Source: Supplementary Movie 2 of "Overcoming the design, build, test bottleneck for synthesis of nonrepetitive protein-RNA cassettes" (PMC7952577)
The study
The authors screen a large library of RNA hairpins in bacteria for binding by the phage coat proteins of MS2, PP7 and Qβ, train neural networks on the data, and design RNA cassettes with several non-identical binding sites, which they test in bacterial and mammalian cells.

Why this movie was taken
It is part of the test of library-derived cassettes in mammalian cells. Live human U2OS (bone osteosarcoma) cells were transiently transfected with two plasmids: one encoding the PP7 coat protein fused to three GFPs (PCP-3xGFP), the other a CMV-driven RNA cassette with ten different PP7-type sites taken from the library. Green is PCP-3xGFP; grey is the differential interference contrast (DIC) image, merged in a single panel. Epifluorescence, 40x oil objective, single Z-plane, 37 °C. The methods give 1500 ms exposure and 30 s between frames; the file has 77 frames. No clock or scale bar is visible in the frames supplied.

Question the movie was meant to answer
How is the green coat-protein signal distributed in cells carrying the cassette, how does it behave over time, and how does it relate to features in the DIC image?

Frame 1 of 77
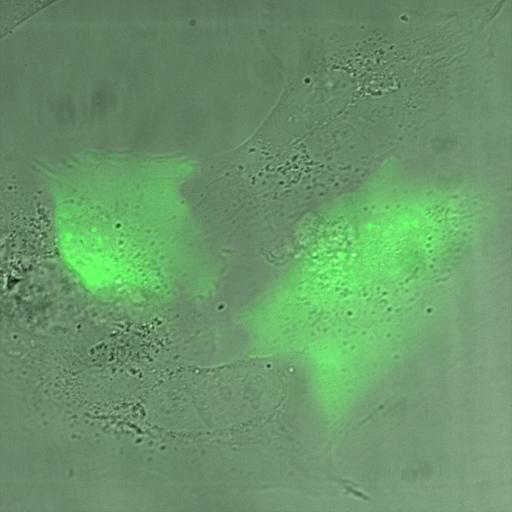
A U2OS cell that takes up both plasmids makes two partners. One is the PP7 coat protein fused to three GFPs, which binds PP7-type hairpins as a dimer; the other is a CMV-driven transcript carrying ten different versions of that hairpin. If most sites fold and bind, one RNA could gather up to ten dimers, about 60 GFPs, and stand out as a spot against unbound protein. The test is whether such spots form, how they move and persist, and whether they coincide with structures visible in DIC.

Two cells express the coat protein strongly, while their neighbours show only DIC detail: granules, probably lysosomes, lipid droplets and other organelles, and in the lower cell a large oval nucleus. That contrast fits transient transfection, which reaches only some cells; only the coat protein is visible, so whether these two cells also make the cassette RNA is an assumption. In both, PCP-3xGFP fills the cell body out to its tapering edges, so much of it is probably unbound or on unresolved RNAs. It is brightest along one side of the left cell and in the granule-rich centre of the right cell, where thicker cytoplasm would also raise an epifluorescence signal. A few small bright puncta already sit in these regions, beside DIC granules. They could be RNA-protein particles, but protein aggregates or vesicle-associated GFP remain possible, and one frame cannot separate these.

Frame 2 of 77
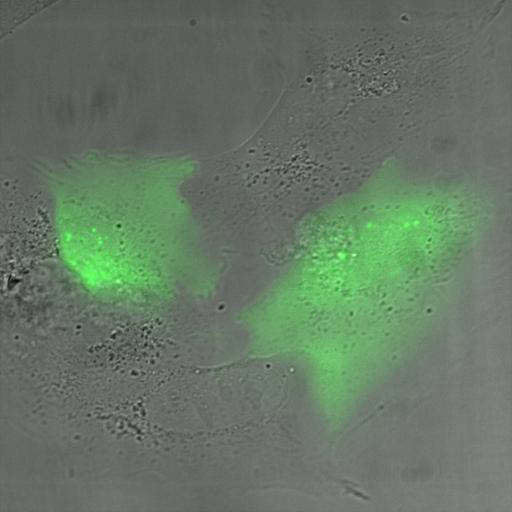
The brightest PCP-3xGFP puncta hold their places while organelles around them move. The left cell keeps its small cluster near the bright margin, and the right cell keeps a prominent spot among its DIC granules. A short row on the far side of that cell's centre is now resolved, an isolated spot and a brighter pair with a faint companion, where frame 1 showed mostly haze. The coat-protein channel dropped by the same amount inside and outside the expressing cells, so a uniform veil lifted and the sharper spots do not report 30 s of new assembly.

In fibroblasts, tagged beta-actin mRNA diffuses at about 0.1 to 0.4 square micrometres per second (PMC4764586), enough to wander micrometres in that time and to blur during a 1.5 s exposure. Spots this steady are therefore more likely tethered or large assemblies, perhaps several cassette RNAs together, though protein aggregates or GFP in lysosomes remain possible. DIC granules in the neighbouring cells have rearranged slightly, consistent with ongoing organelle transport, while the expressing cells keep their outlines.

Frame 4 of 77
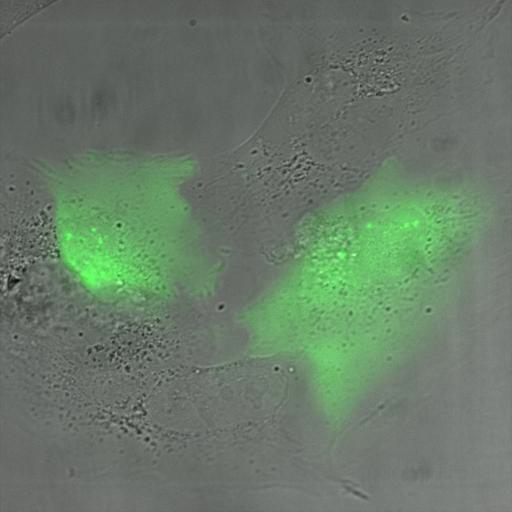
Over this minute the brightest PCP-3xGFP assemblies stay anchored while organelles keep moving around them. The cluster near the left cell's bright margin, the large spot among the right cell's granules and the short row beyond it all hold their spacing. In the unlabelled lower cell, a dark granule moves steadily along the border with the right cell, probably carried by a motor. Dark granules inside the right cell shift too, without dragging the row along. The row's spots are therefore unlikely to be cargo on those mobile organelles, though the large spot could still belong to a stationary vesicle.

The right cell's dark granules partly outline a smoother area with the row near its edge. This may be the nucleus, which would make the row perinuclear or nuclear, but one epifluorescence plane cannot tell. The pale point beside the largest spot looks like a refractile DIC granule rather than coat protein. No spot clearly appears, splits or merges.

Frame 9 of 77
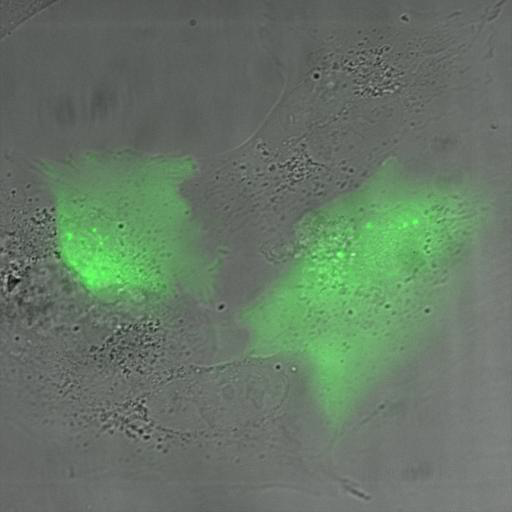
The PCP-3xGFP assemblies keep their places for another two and a half minutes, so their confinement now spans about four minutes. The right cell's row keeps its spacing, and the large spot stays beside the same pale, refractile granule; the left cell's leading puncta hold too. Meanwhile a dark granule in the upper unlabelled cell travels toward that cell's granule cluster, and the clusters in the unlabelled cells rearrange. These neighbours remain active, so the spots' stillness is not a sign that transport has stopped across the field. The dark granule that had been travelling along the lower cell's border now stops, a run followed by a pause, as motor-driven cargo often shows.

No spot clearly splits, merges or flares beyond frame-to-frame flicker. This favours large, slowly exchanging or anchored assemblies. In vitro and in bacteria, hairpin RNAs and phage coat proteins form solid-like, gel-like granules (PMC9649756), which would behave this way. If the row is nuclear, transcripts gathered at transfected plasmids are another explanation, but stable protein aggregates would look the same. The surrounding haze also persists, probably a large pool of coat protein outside these assemblies.

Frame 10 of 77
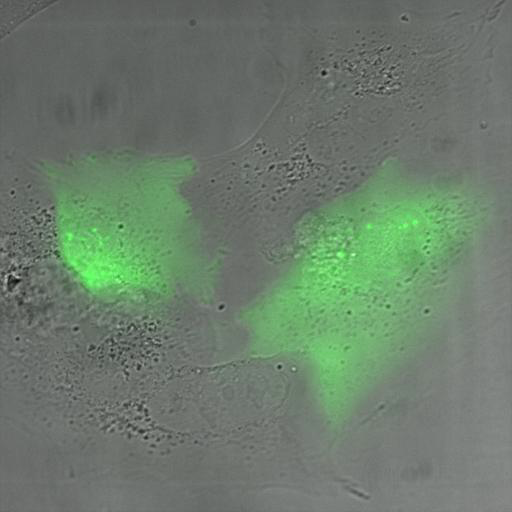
The PCP-3xGFP assemblies remain anchored over these 30 s, and their brightness changes little enough to be flicker. In the left cell the leading punctum and its two smaller neighbours keep their contrast to within about a tenth and keep their spacing. In the right cell, the row and large spot also hold their places, and the faint companion beside the row's middle spot is at its most distinct. DIC detail looks crisper across several cells at once, but the transmitted light rises by about 5% over the whole field, which accounts for much of that; it says nothing about coat protein leaving or joining RNA.

In the upper unlabelled cell, the large dark granule takes a second step inward, approaching the granule cluster. Two successive steps in one direction fit motor-driven transport, perhaps dynein on microtubules, though the motor is not labelled and drift within the cytoplasm is not excluded. The contrast with the spots persists, but does not distinguish anchored RNA assemblies from protein aggregates.

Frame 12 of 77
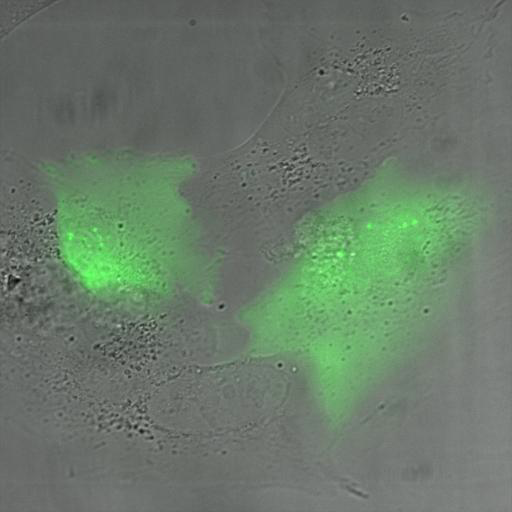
The PCP-3xGFP assemblies stay anchored for another minute while organelle transport in the neighbours goes on in bursts. In the unlabelled cell below the left expressing cell, a dark granule jumps about two of its own diameters in the first 30 s, then stops, while a similar granule nearby moves much less. A run then a pause fits a motor engaging and releasing a microtubule better than bulk cytoplasmic flow. The upper cell's large granule no longer moves inward and slips slightly away from the cluster, so its inward run was short.

The right cell's row and large spot and the left cell's leading punctum keep their positions. The row's bright pair keeps its spacing, but the faint companion beside the middle spot now blurs into it. That is near the resolution limit and is not evidence of fusion. The right cell's tip facing the left cell keeps its outline, so the assemblies are being watched in a cell body that is not shifting at this end.

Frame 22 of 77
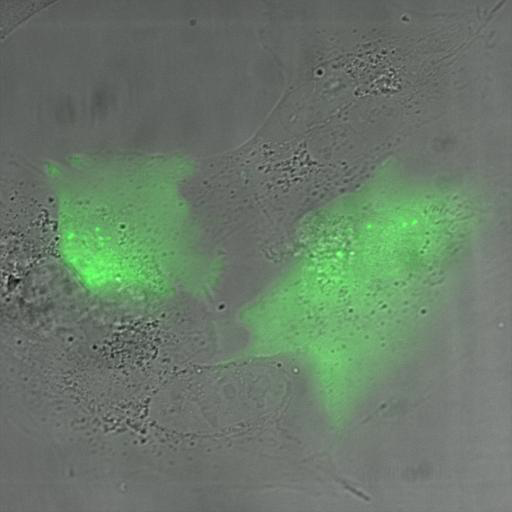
The left cell reshapes its edge over these five minutes while the leading PCP-3xGFP assemblies in both cells stay anchored. Its ragged edge facing the right cell remodels into a broader, scalloped fan. Its lower tip draws back, leaving fine strands that are probably retraction fibres still attached to the substrate. Actin-driven protrusion beside local adhesion release would explain this, though neither is labelled. Diffuse coat protein follows the new outline, as expected of a mobile pool. The right cell's facing tip stays where it was; coat protein is now clearer in a thin process along the lower cell's border.

The right cell's row and large spot hold position, extending their confinement to about ten minutes, although the faint companion beside the row's middle spot has sunk toward the surrounding haze. The left cell's leading punctum also stays put, but a smaller neighbour shifts slightly away from it, so not every assembly there is equally fixed. Granule clusters in the unlabelled cells continue to rearrange. This persistence strengthens the case for anchoring or slow, bulky assemblies, without showing that they contain cassette RNA.

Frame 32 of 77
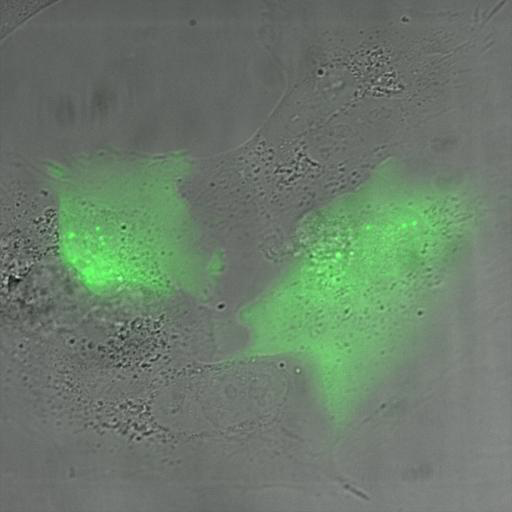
The left cell keeps remodelling its thin margin. Its fan facing the right cell loses its scalloped front and contracts into a compact lobe, set off from the cell body by a dimmer strip. The lobe forms within the first few minutes, then persists. It is probably a ruffle or folded lamella piling up as the surrounding sheet retracts, so its stronger PCP-3xGFP signal more likely reports thicker cytoplasm than new RNA assemblies. Fine spikes still line the cell's upper edge, as they have from the start; they may be filopodia or retraction fibres.

None of this displaces the leading puncta by more than a small step. The right cell's row and large spot and the left cell's leading punctum remain close to where they began, over about 15 minutes in all. The row's bright pair keeps its spacing almost exactly, while the faint companion beside its middle spot is now hard to tell from the haze; it may have dispersed, left focus or joined its neighbour, and these cannot be separated here. Granule clusters in the unlabelled cells keep rearranging, so the difference in mobility persists, but it still cannot tell anchored RNA from protein aggregates.

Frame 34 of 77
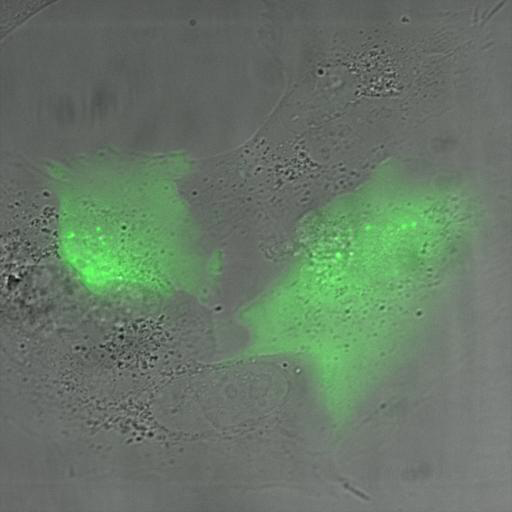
The PCP-3xGFP assemblies remain anchored over this minute. The right cell's row keeps its spacing, with the bright pair still separate, the large spot stays among its granules, and the left cell's clearest puncta hold too. Only the row's middle spot looks slightly duller, within the flicker seen before. A faint point beside it rises a little above the haze at the place where its companion sat earlier, too weakly to call new assembly.

The left cell's detached-looking lobe narrows slightly, with the coat protein simply marking its cytoplasm. The cell also begins to act on the dark particle just beyond its lower tip. That particle had kept its place through the preceding minutes, with a fine strand running to it from the tip, and it now takes a first small step. This fits a retraction fibre or a rim of membrane starting to pull, although the strand's composition is unknown. Granule clusters in the unlabelled cells keep changing, consistent with active organelle transport. The spots' behaviour extends the earlier pattern without revealing what they contain.

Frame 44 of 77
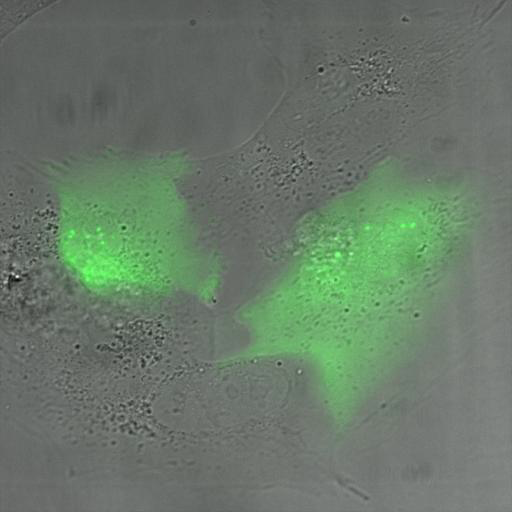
The left cell's retracted margin keeps changing, but its PCP-3xGFP assemblies do not follow it. Over these five minutes the lobe thins to an upright strip that loses signal at its upper end, while its lower end fills in and broadens, rejoining the cell body through brighter cytoplasm. The ruffle or folded lamella is probably shifting along the edge, taking diffuse coat protein with it. Signal now reaches the dark particle at the cell's lower tip, which edges toward the cell. A shortening retraction fibre could draw it in, though local spreading would also help close the gap.

The right cell slowly loses coat protein from its thin margin on the far side from the left cell, while its granule-rich centre keeps its signal, so that margin is probably thinning and drawing in. Its row and large spot, and the left cell's leading puncta, move only slightly through about 21 minutes; the row's bright pair closes by roughly a tenth but stays two spots. They show no clear fading beyond flicker, which suggests durable assemblies with limited bleaching, but does not establish that they contain RNA. Granule clusters in the unlabelled cells still rearrange.

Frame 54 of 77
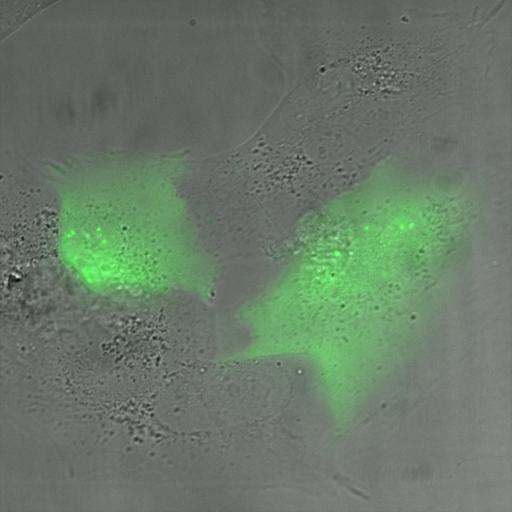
The left cell dissolves its marginal lobe back into the cell edge, while the PCP-3xGFP assemblies in both cells stay where they were. For the first minute or two the lobe keeps its stronger signal, then it dims and the darker gap behind it fills, leaving one continuous tapering corner. This is what a ruffle or folded lamella would do as it flattens. It supports reading the lobe's brightness as cytoplasmic thickness rather than local RNA assembly. The dark particle at the tip is drawn slightly closer to the cell, in keeping with continued retraction of that corner.

The right cell's close pair, the third spot in the row and the large spot keep their spacing, as do the left cell's clearest puncta, extending their confinement to about 26 minutes. Granules in the right cell's cytoplasm and in unlabelled neighbours rearrange, whereas the upper cell's large granule hardly moves. Confinement this long favours anchoring or very bulky assemblies, but still cannot show whether they hold cassette RNA.

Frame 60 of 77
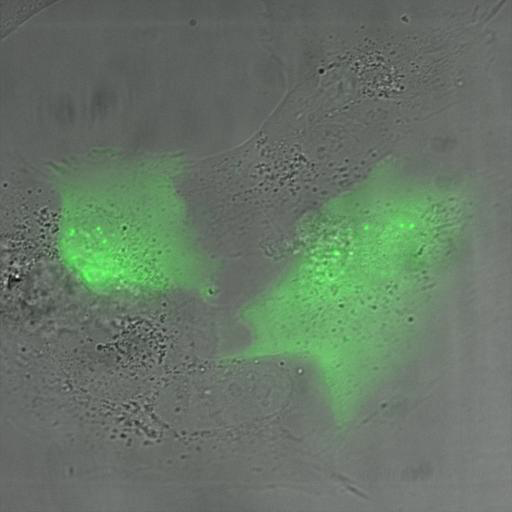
The left cell tightens its lower corner into a small knob around the dark particle, while the PCP-3xGFP assemblies stay put. The thin cytoplasm extending just past the particle draws back a little, and diffuse coat protein then outlines the particle closely. The particle itself barely moves over these three minutes, so it is probably held by a remaining adhesion, or lies on a patch of membrane that is. Thicker cytoplasm in the rounded tip would explain the local signal without RNA gathering there. The right cell's facing corner keeps its outline; what moves is its opposite, thin margin, which keeps drawing in as the coat-protein signal there fades.

The right cell's row and large spot and the left cell's separate puncta hold position, bringing their confinement to nearly 30 minutes with no clear fading. Granule clusters in the unlabelled cells keep shifting. The contrast supports durable, constrained assemblies, but still leaves their RNA content unproven.

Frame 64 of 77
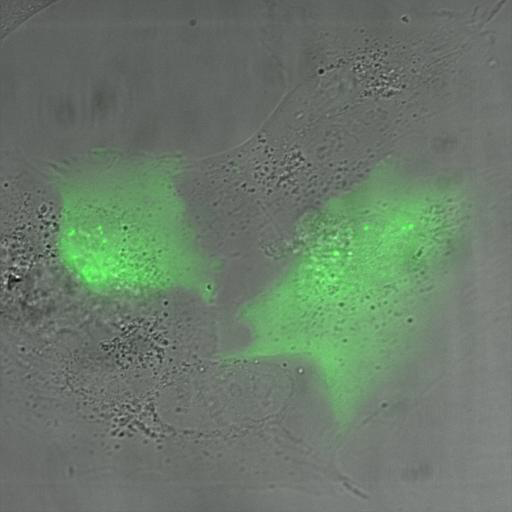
The left cell draws the dark particle at its lower corner a little further toward the cell body, while most PCP-3xGFP assemblies stay anchored. As the particle moves in, cytoplasm carrying diffuse coat protein fills a short point beyond it, so the particle is not simply being pushed ahead of a spreading edge. It probably moves in small steps as adhesions or membrane around it yield, and the tip's signal still tracks cytoplasm rather than RNA.

In the right cell, the large spot and the row's isolated member hold position, but the bright pair closes. Its inner member moves toward its partner over the two minutes, shortening their spacing by more than a quarter, and looks dimmer at the end. The two remain separate, so this is relative motion within a small space, perhaps with a slight change in height, rather than fusion. The left cell's clearest puncta also persist, to nearly 32 minutes. Granule clusters in the unlabelled cells keep rearranging, so transport continues around assemblies whose RNA content remains unproven.

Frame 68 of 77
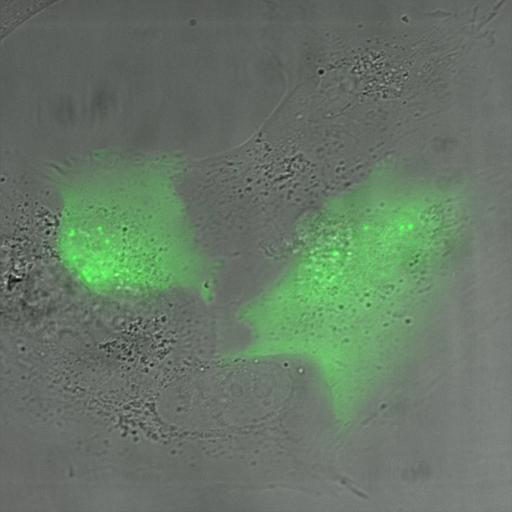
The right cell's bright PCP-3xGFP pair separates again, confirming that its recent convergence was movement within a small space rather than fusion. The two spots draw apart by about a quarter over roughly a minute, while the row's isolated member and the large spot stay in place. Nearby in the same cell, toward its thin far margin, an elongated dark body loosens into several separate granules. Organelles in this expressing cell therefore remain mobile while the spots are held within a small range. The left cell's clearest puncta also persist, at about 33.5 minutes.

The left cell's lower corner narrows into a small, compact tip. Most of its coat protein now lies beyond the dark particle, which sits at the neck of the tip and shifts slightly toward the cell. This looks like slow retraction around a remaining attachment, with cytoplasm left behind in the trailing point. None of this shows whether the stable assemblies contain cassette RNA.

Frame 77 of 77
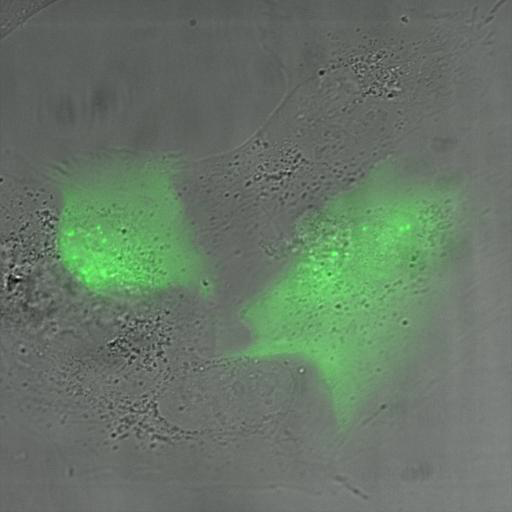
The right cell's PCP-3xGFP assemblies remain confined to the end, about 38 minutes in all. The close pair draws together again but stays two spots, as expected of jiggling in a small space. The row's isolated member, the large spot and the left cell's clearest puncta persist with little change in contrast. The right cell's thin far margin draws in further and loses more coat protein, while its granule-rich centre keeps its signal.

Around the spots, transport continues: granule clusters rearrange, and a dark granule at the lower cell's border fades to a faint trace while its pale neighbour stays, probably by moving out of the focal plane. The left cell smooths its edge facing the right cell and thins at its lower corner, with less coat protein beyond the particle, consistent with slow retraction.

Overall, a broad, mobile-looking pool coexists with a few long-lived assemblies. They drift slowly with their surroundings, the large spot keeping step with its pale granule neighbour, but do not follow the organelles that travel individually. That fits anchored or bulky RNA-protein complexes, but without a cassette-free control or RNA label, protein aggregates remain possible.

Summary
U2OS cells transfected for PCP-3xGFP and an RNA with ten PP7-type hairpins could gather up to about 60 GFPs on one RNA and show it as a spot. Two cells express the coat protein strongly. Throughout 38 min most of it is diffuse, while a few puncta persist: a row beside the right cell's probable nucleus, a large spot among its granules, and a cluster near the left cell's bright margin. They are distinct once the uniform veil of frame 1 lifts, and keep their contrast to the end, while mean coat-protein signal falls by only about 6 to 9% after frame 2.

The cells reshape around them. The left cell's scalloped fan contracts into a lobe by 15.5 min, which shifts along the edge and flattens by about 26 min; its lower corner then draws in a dark particle that had not moved for 15 min. The right cell's thin far margin draws in throughout and loses nearly half its coat-protein signal, while the granule-rich centre keeps its own. Diffuse coat protein follows these shapes.

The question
The movie answers this partly. Coat protein forms a broad pool plus a few puncta in both expressing cells (frame 10). The clearest puncta persist to frame 77 with little displacement and no obvious fading (frames 10, 32, 60, 77). In DIC, the large spot and left cluster lie in granule-rich cytoplasm; the row lies at the edge of a smoother area, probably the nucleus. The large spot keeps step with a pale refractile granule beside it, but no punctum follows the organelles that travel individually. The smoother area is no brighter than the granule-rich centre, whereas coat protein strongly fills nuclei in two of the paper's other PCP-GFP movies, so a compartment cannot be assigned here. Without a matched cassette-free control or an RNA label, the movie cannot show that the puncta contain cassette RNA. Gel-like granules of hairpin RNA and coat protein, seen in vitro and in bacteria (PMC9649756), and protein aggregates would both fit.

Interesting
First, the row's bright pair keeps an almost constant spacing for about 17 min, then closes by more than a quarter in steps, separating and closing again between frames 60 and 77 without fusing. A faint companion beside the middle spot fades into the haze between frames 10 and 26; it may have dispersed, joined its neighbour or left focus. Confidence in the pair's motion is fairly high, and in the companion's fate low; fast z-stacks with intensity tracking would help, and DNA stain with plasmid and RNA FISH would test whether the row marks transcription sites.

Second, the right cell's row, large spot and pale granule drift slowly away from the withdrawing far margin, by about a tenth to a fifth of the row's length, while an isolated dark granule travels several times further (frames 2–77). A fixed mark outside the cells does not move, so this is not stage drift. The spots probably ride with the nucleus or central cytoplasm as the cell contracts. Confidence in the drift is high and in its cause low; nuclear and actin markers, with a myosin inhibitor, would test it.

Third, the left cell retracts its lower corner around the dark particle, pulling it from about frame 33 onward, possibly through a retraction fibre. Confidence in the retraction is fairly high, but low in the attachment. Actin and paxillin labels with a membrane dye would test it.

